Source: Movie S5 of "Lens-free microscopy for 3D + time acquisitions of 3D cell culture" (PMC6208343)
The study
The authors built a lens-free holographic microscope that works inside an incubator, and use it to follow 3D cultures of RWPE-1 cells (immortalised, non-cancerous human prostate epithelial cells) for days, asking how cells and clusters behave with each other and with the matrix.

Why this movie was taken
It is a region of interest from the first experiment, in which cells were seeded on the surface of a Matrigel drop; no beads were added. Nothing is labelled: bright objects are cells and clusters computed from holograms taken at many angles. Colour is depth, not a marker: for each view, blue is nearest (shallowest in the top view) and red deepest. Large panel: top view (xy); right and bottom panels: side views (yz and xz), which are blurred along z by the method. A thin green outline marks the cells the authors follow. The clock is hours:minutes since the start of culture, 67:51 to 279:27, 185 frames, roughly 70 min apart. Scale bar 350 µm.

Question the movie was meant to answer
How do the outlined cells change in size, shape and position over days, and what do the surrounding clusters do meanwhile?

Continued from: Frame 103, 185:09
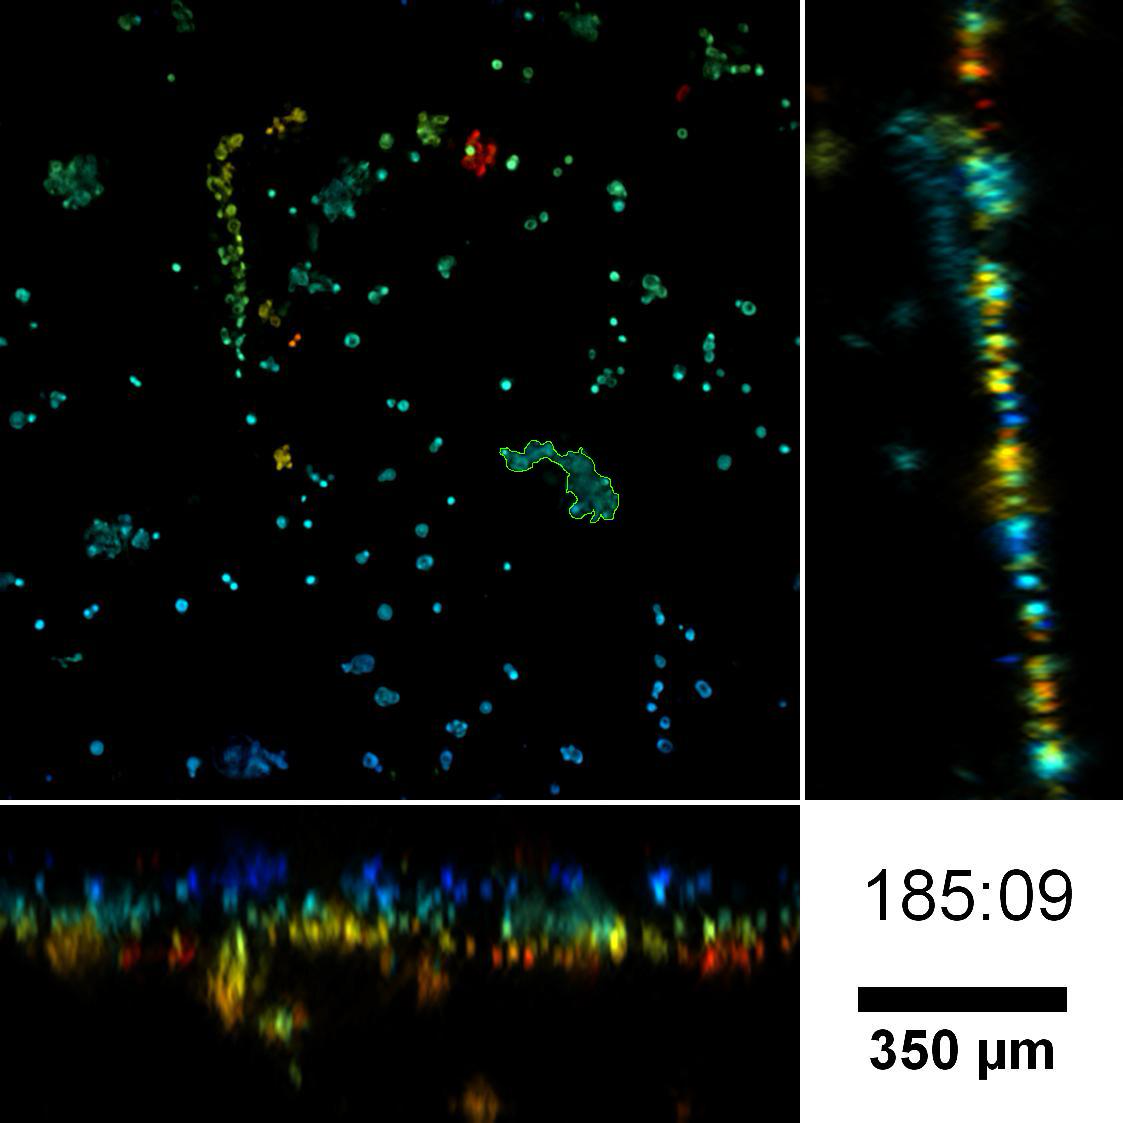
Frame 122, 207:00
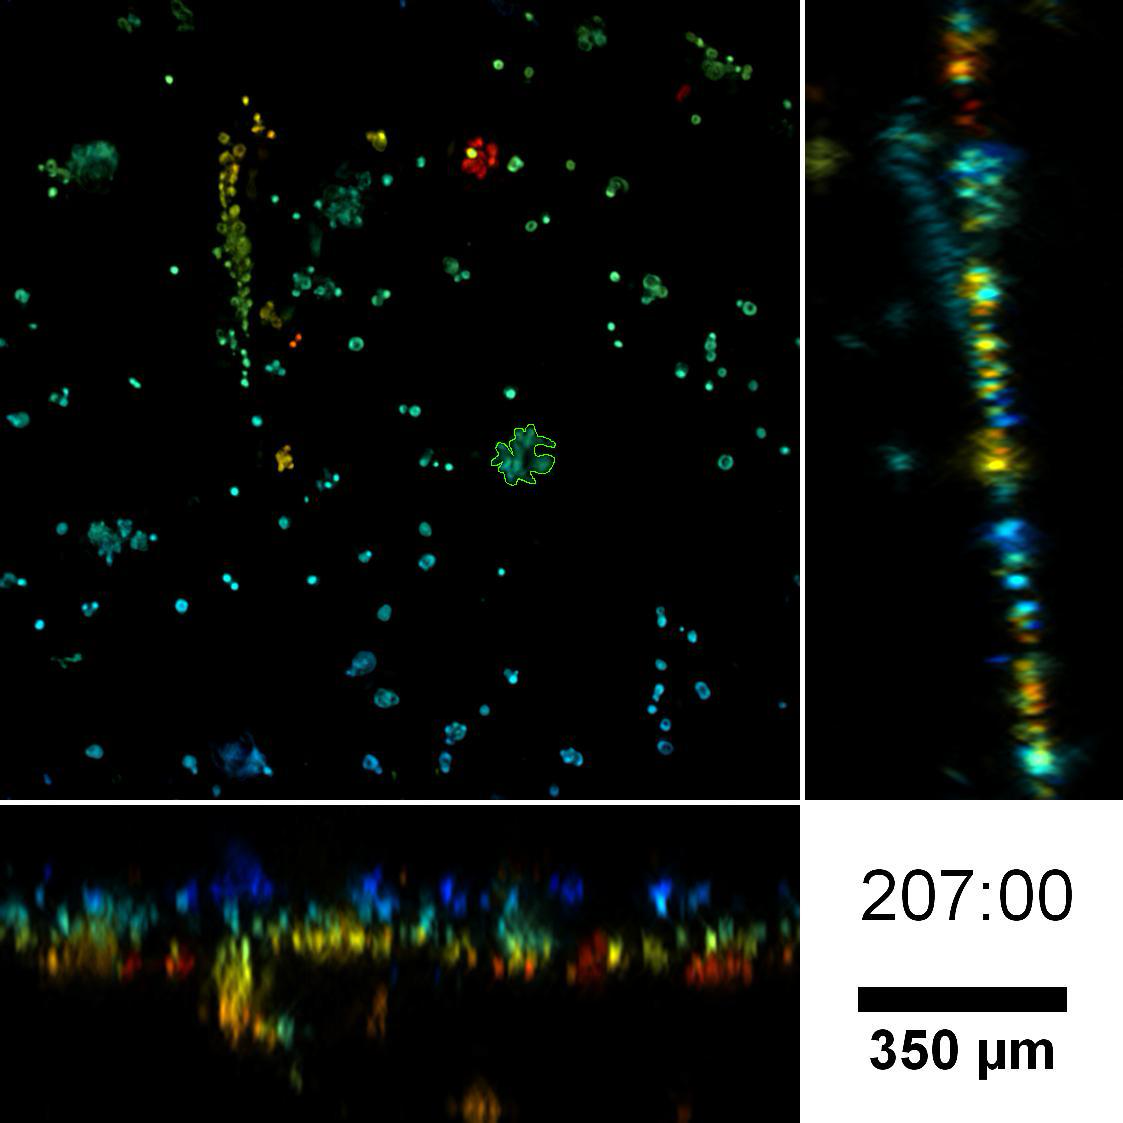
The outlined mass now strains the gel around it and moves as a cohesive group. Several quiet spheres 130–250 µm away, most never touching it, are drawn inward by about 25–45 µm. Those on the side it leaves peak near 190:54, those it is approaching near 196:39–197:48, while spheres beyond 350 µm barely move. From about 199 h they slide back, recovering some 40–80% by 207:00. Distance-graded inward movement followed by recoil, in otherwise still spheres, fits traction carried by an elastic gel better than crawling. Contractile muscle cells on a Matrigel–collagen gel transmit force this way (PMC11118126); here actomyosin pulling through integrins is the likely source.

Meanwhile the mass spreads to about 13,000 µm² near 189:45, then its centre travels roughly 120 µm in 10 hours, about 11 µm/h. The recoil starts just before it splits in two at 200:06; the pieces rejoin by 202:24, so breakage is reversible. Between 204:42 and 205:51 its area drops by about 40%, to a lobed body about 105 µm across. Its signal falls too, so piling up alone does not explain this; cells may have left, but no fragment is seen.

A small neighbour stretches toward the mass around 200:06 but remains separate. The long strand thickens along its middle. A ragged cluster near the deepest one vanishes between 202:24 and 203:33, perhaps detaching, since the smaller deep object beside it was already there.

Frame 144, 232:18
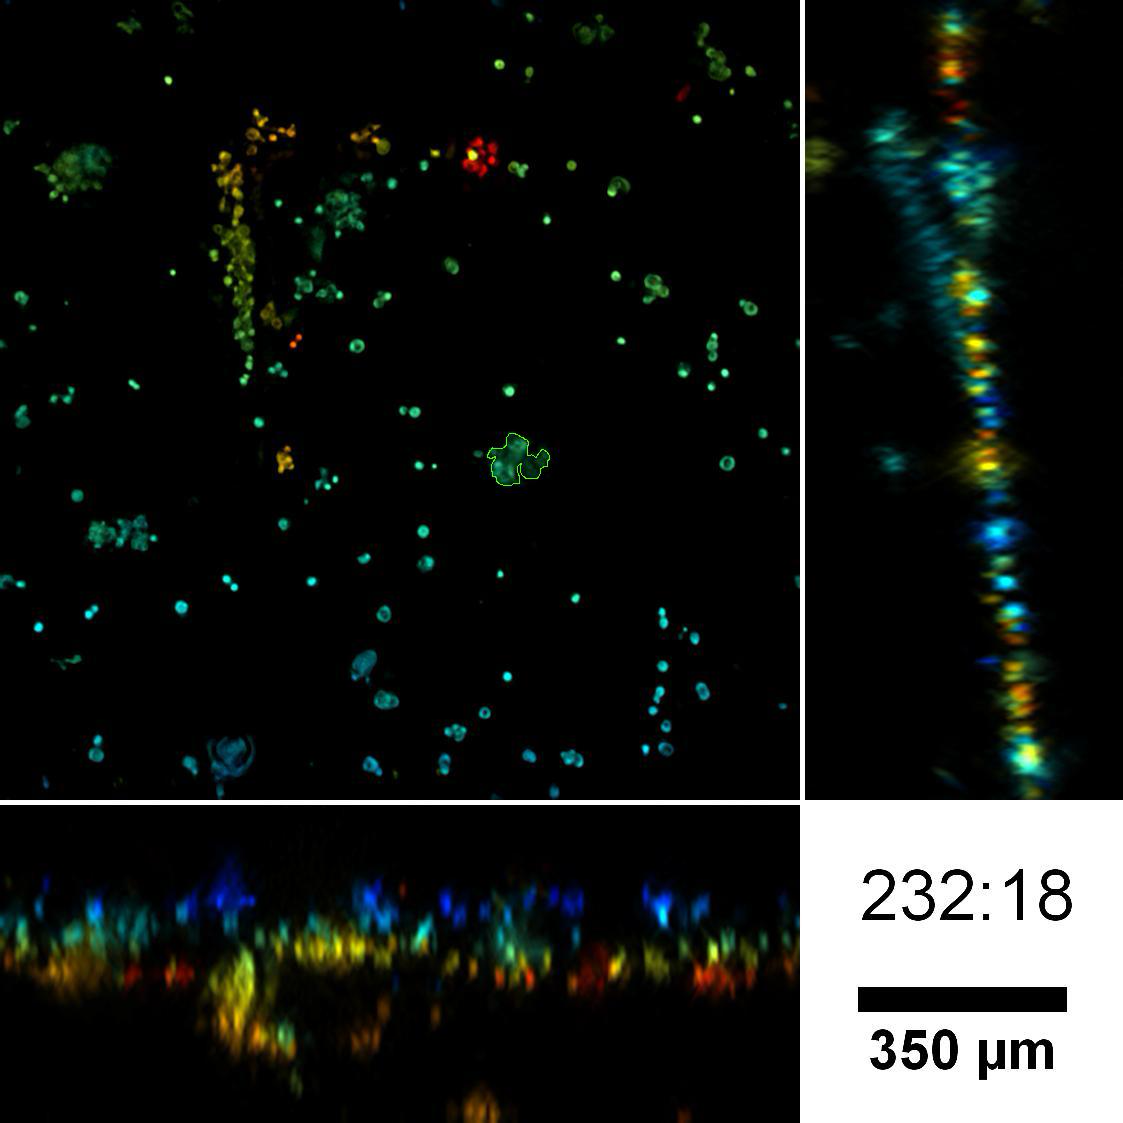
The outlined mass settles again into remodelling in place. It stretches obliquely by 211:36, gathers into a rounded body by 215:03–219:39, then becomes notched and ends as two joined lobes, roughly 105 by 90 µm. Its centre moves only about 15 µm in 25 hours and no clear recruitment is visible. Opposed traction and cortical contraction probably still compete, with no large partner close by to bias them.

Activity shifts to the surroundings. The long strand's deep end spreads into a loose group, and more cells appear around the neighbouring deep cluster and toward the deepest one; invasion or division could explain this. A ragged cluster at the shallow margin rounds up from about 224:15, ending with concentric rims about 80 µm across. This resembles acinar organisation, but holographic rings prevent identifying a lumen.

In the short file, spheres hold position for the whole interval, apart from a newcomer at its end, so being in a file does not itself cause merging. The field deepens together, indicating drift.

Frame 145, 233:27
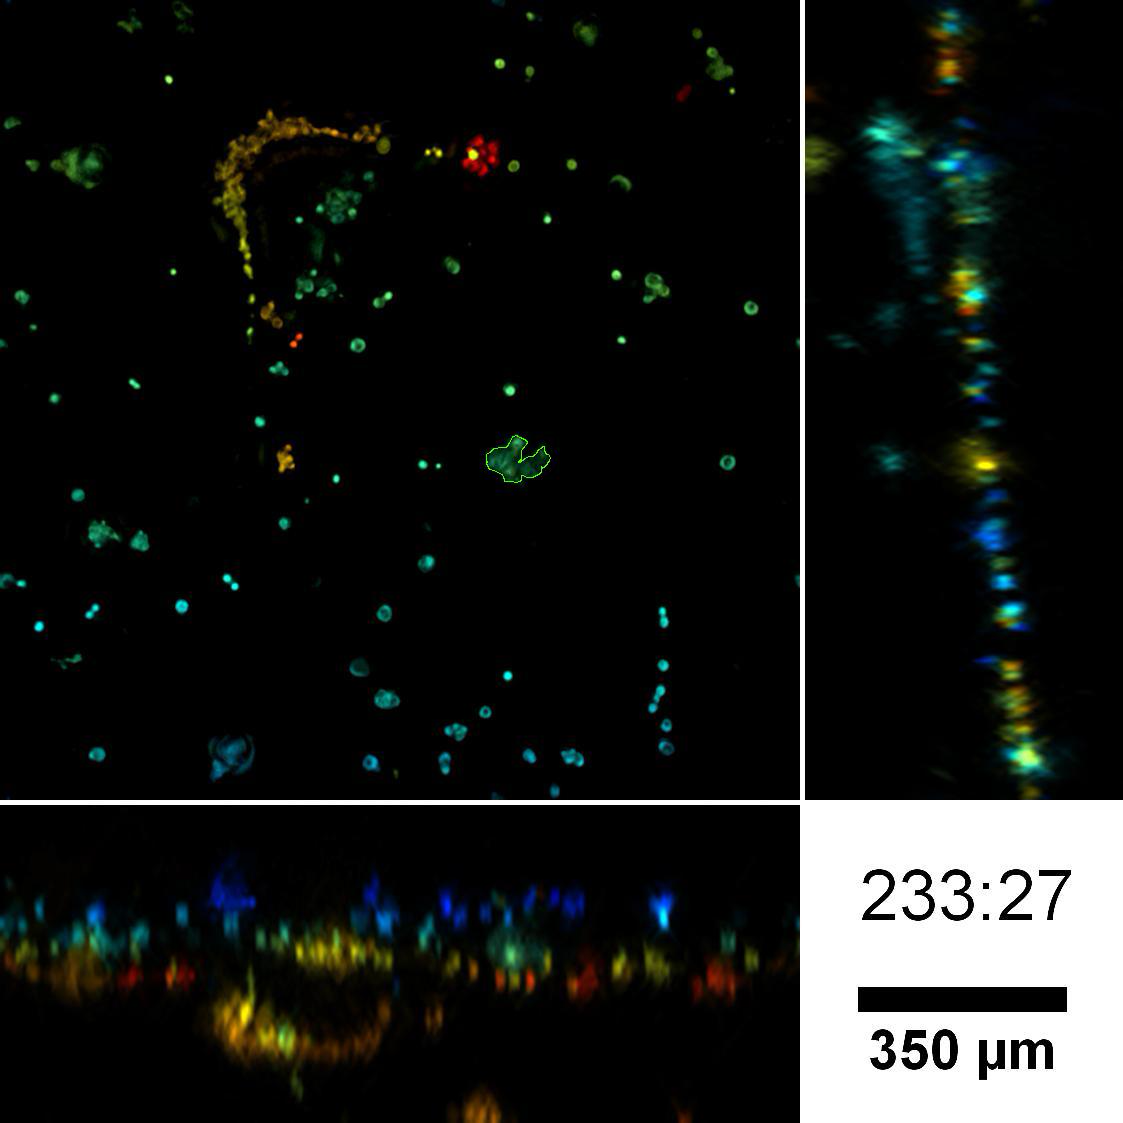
The culture has probably been disturbed mechanically, for instance by a medium change, rather than crossing a biological threshold. Within 69 minutes, dozens of small round cells disappear across the field while neighbours at the same depth stay exactly in place: the short file keeps its spheres but loses its newcomer and the cells beside it. Loss from reconstruction is possible, but weakly attached or dead cells washing off fits better. Survivors are presumably better anchored through integrins.

The long strand has been rearranged too. Its shallow end thins and shortens, and its cells now form a continuous arc reaching some 250 µm sideways and sagging below the layer. That far outpaces the 30 µm/h migrant, suggesting a slack cord of adherent cells carried passively. Its earlier reading as an invading strand guided by gel strain is therefore weakened.

The outlined mass holds its position and its two lobes stay joined, only shifting their notch, so its attachment survives.

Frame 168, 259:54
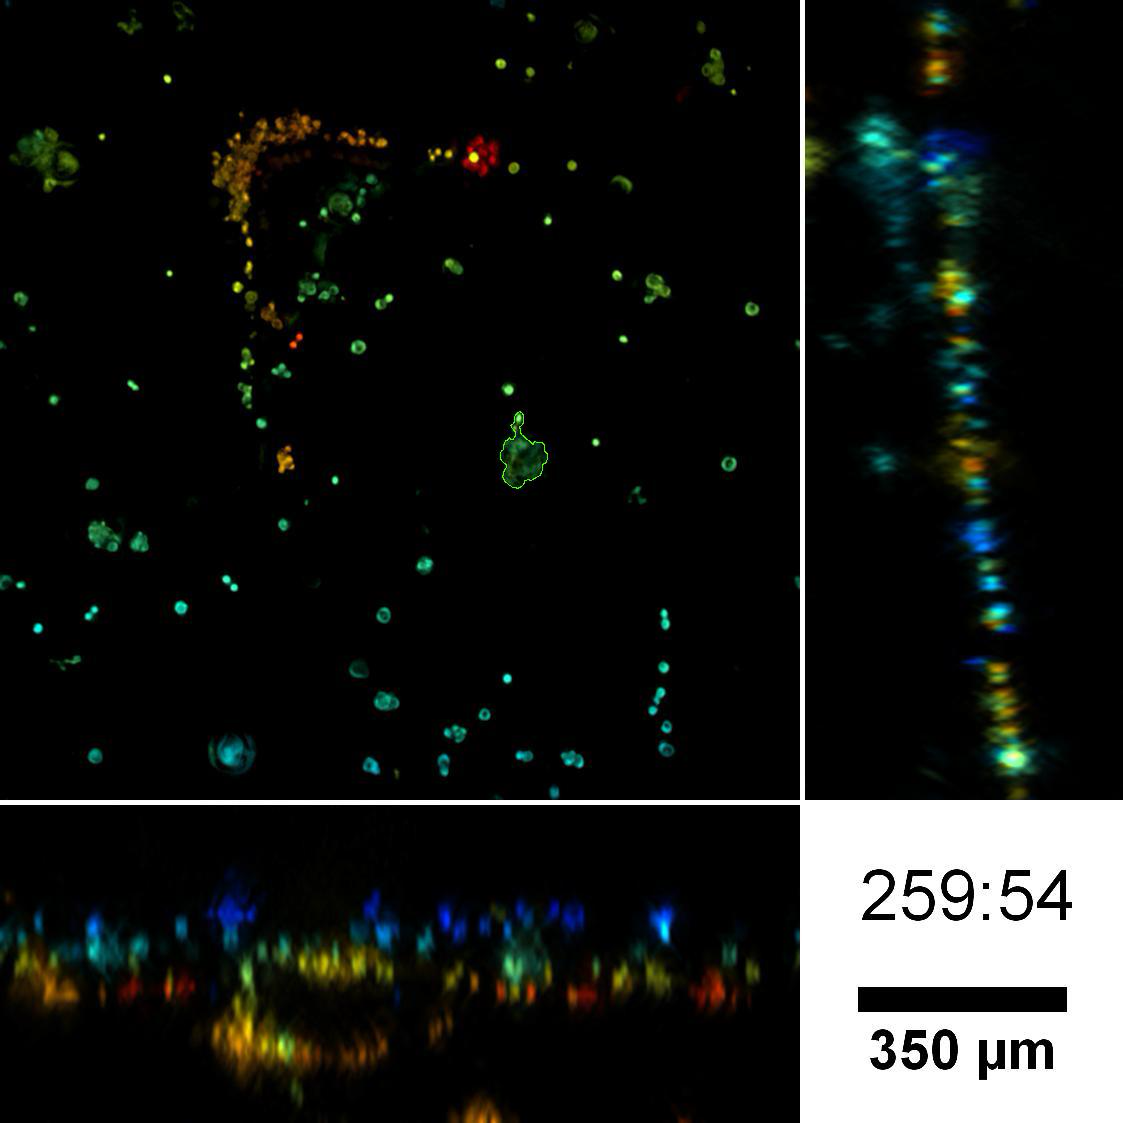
The outlined mass resumes recruiting, on a small scale, then rounds up. By 239:12 it extends an arm toward two small round cells on one side, probably left by the neighbour that once stretched toward it, and by 241:30 it has taken them in. So earlier separation did not mean they could not join. Its lobes then gather into a compact body roughly 80 µm across, probably as cortical actomyosin and junctions outcompete edge traction. Another small cell first shows at 234:36, separated by a narrow gap, and becomes tethered to the mass by 239:12. By 259:54 this tether is a thin stalk, some 45 µm long with the cell as its knobbed tip, facing the small round neighbour, which remains separate. The tip is therefore a cell held by contact rather than simply a probing arm.

Another ragged cluster, near the field's edge, crawls about 55 µm, mainly between 242:39 and 250:42, and meets the small cell beside it, so motility and recruitment survived the disturbance. The shallow-margin cluster keeps its concentric rims and draws in a small tail of cells, becoming fully round by 259:54.

The displaced arc keeps its shape but its cells clump at the bend, while its legs become separated beads, suggesting adhesion and contraction now break up the cord. The short file is unchanged and no second mass loss occurs, supporting a one-off disturbance.

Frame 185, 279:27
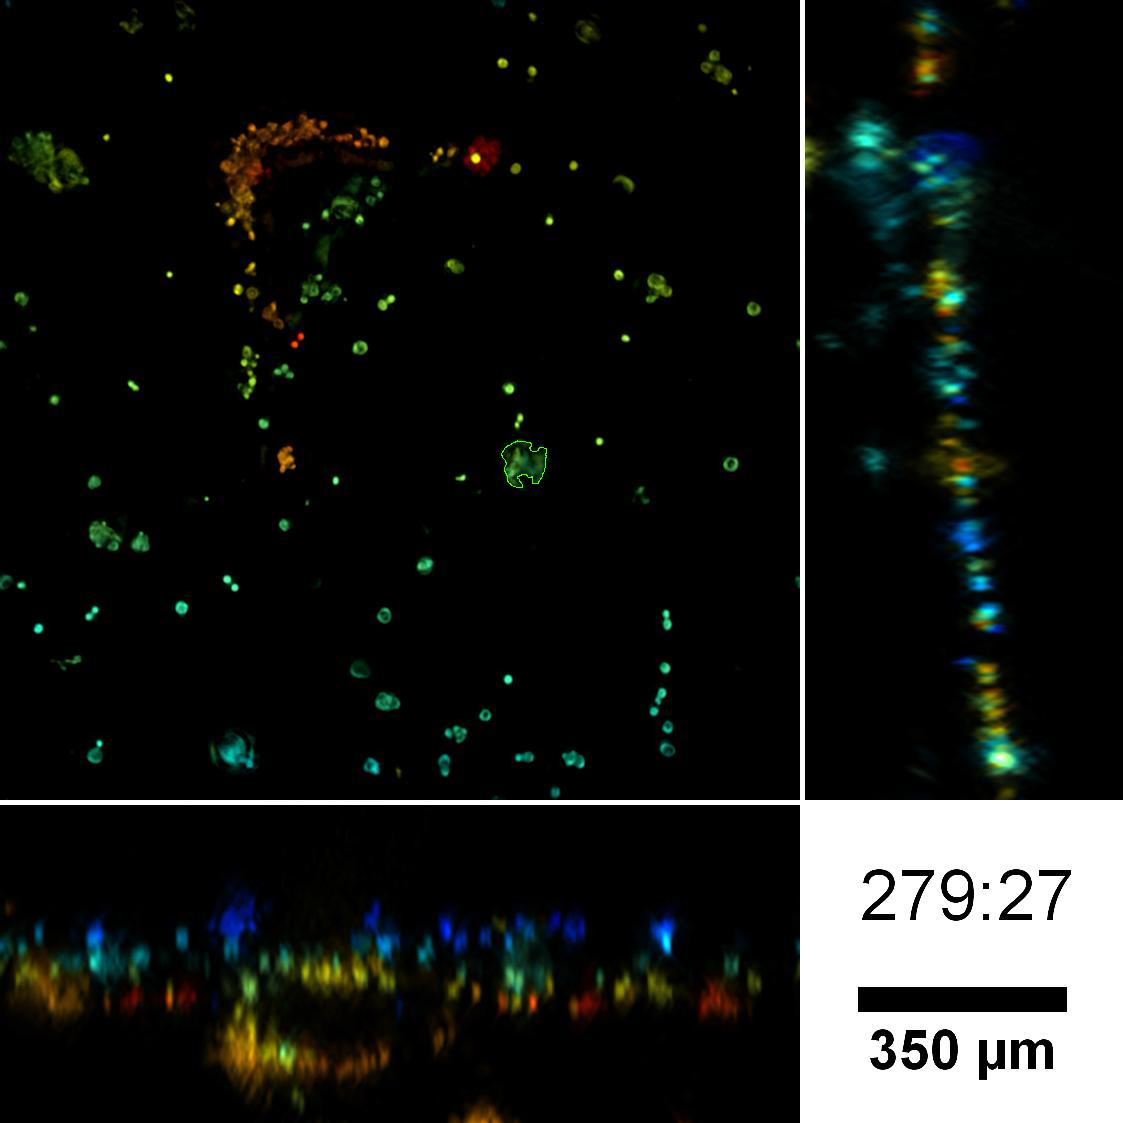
The outlined mass loses its tethered cell and stays compact, ending the movie without a new recruit. By 270:15 the body is separate from the knobbed tip, which remains almost where it was as two small round cells. Contact and tethering for about 30 hours therefore did not guarantee incorporation; actomyosin tension or a weak junction could have broken the thread. The mass is now roughly 75 µm across, notched and nearly stationary, suggesting its edge cells still remodel without a consistent pull in one direction.

The shallow-margin cluster keeps its round body and concentric rims to the end, with only a small cell showing at its edge, so this form is stable for some two days, although the rims still cannot be read as a lumen. The field-edge cluster reshapes but stays ragged. In the displaced arc, cells stay gathered at the bend while gaps widen between the beads below, supporting continued cord break-up. The short file still does not merge, so active recruitment and quiet, separate spheres coexist to the end.

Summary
RWPE-1 cells on Matrigel built clusters here mainly by moving, touching and merging. At 67:51 they were sparse single cells and small clusters. An outlined cell crawled at about 30 µm/h, joined an irregular pair by 77:03 and, after a small cell joined by 92:00, formed one body of about 50 µm by 98:54. The group then reached a neighbouring sphere (115:00) and absorbed further clusters by 123:03. After a stationary spell it merged again, forming a band over 200 µm long at 185:09. It then pulled on the gel: otherwise quiet spheres up to about 250 µm away moved 25–45 µm toward it by 190:54–197:48, then slid partly back. The mass meanwhile travelled at about 11 µm/h, split at 200:06, rejoined by 202:24, abruptly shrank at 205:51 and ended at about 75 µm across. Integrin traction and actomyosin probably drive this, with E-cadherin junctions holding cells together; no molecule was imaged. Deep clusters mostly stayed put and became lobed, suggesting division. At 233:27 about a third of the small round cells vanished abruptly and a long cord shifted, probably through mechanical disturbance.

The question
Largely answered for behaviour, not for cause. The outlined cells change from three separate objects (67:51) to one chain (115:00), a long band (185:09) and a compact mass (232:18, 279:27). The mass ends roughly 280 µm from the original pair, moving mostly between about 175 and 207 h. Surrounding clusters behave differently: some are absorbed, some crawl or fragment, some are passively dragged and released, and a short file of spheres stays separate to the end. The sudden shrinkage at 205:51 is unexplained: signal falls with area, so cells may have left as well as contracted, and reconstruction contrast is not a cell count. Division cannot be separated from aggregation, and the movie does not show what causes approach or adhesion.

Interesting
First, surface cells aggregate, while a deep round cell (67:51) becomes a many-lobed rosette in place (115:00–232:18). Gel confinement may favour clonal growth. Moderately sure; test with mixed-colour cells and a nuclear label, seeded on or within the gel.

Second, traction appears when the mass is largest and most spread (185–198 h), and the gel begins to recoil just before the mass splits. Spheres are pulled more the closer they are, and return only 40–80% by 207:00, so the gel is probably partly elastic and partly remodelled. Fairly sure of the strain, since the same tracking shows none in the next day; whether strain guides recruitment is a guess. Test with embedded beads for strain, and by inhibiting myosin or blocking β1 integrin.

Third, the loss at 233:27 removed many small round cells while equally exposed neighbours stayed, so apparently quiet spheres may differ in anchorage or viability. Fairly sure of the loss, unsure of its cause; test by checking the medium-change log, applying gentle controlled flow, and staining for death and active β1 integrin.

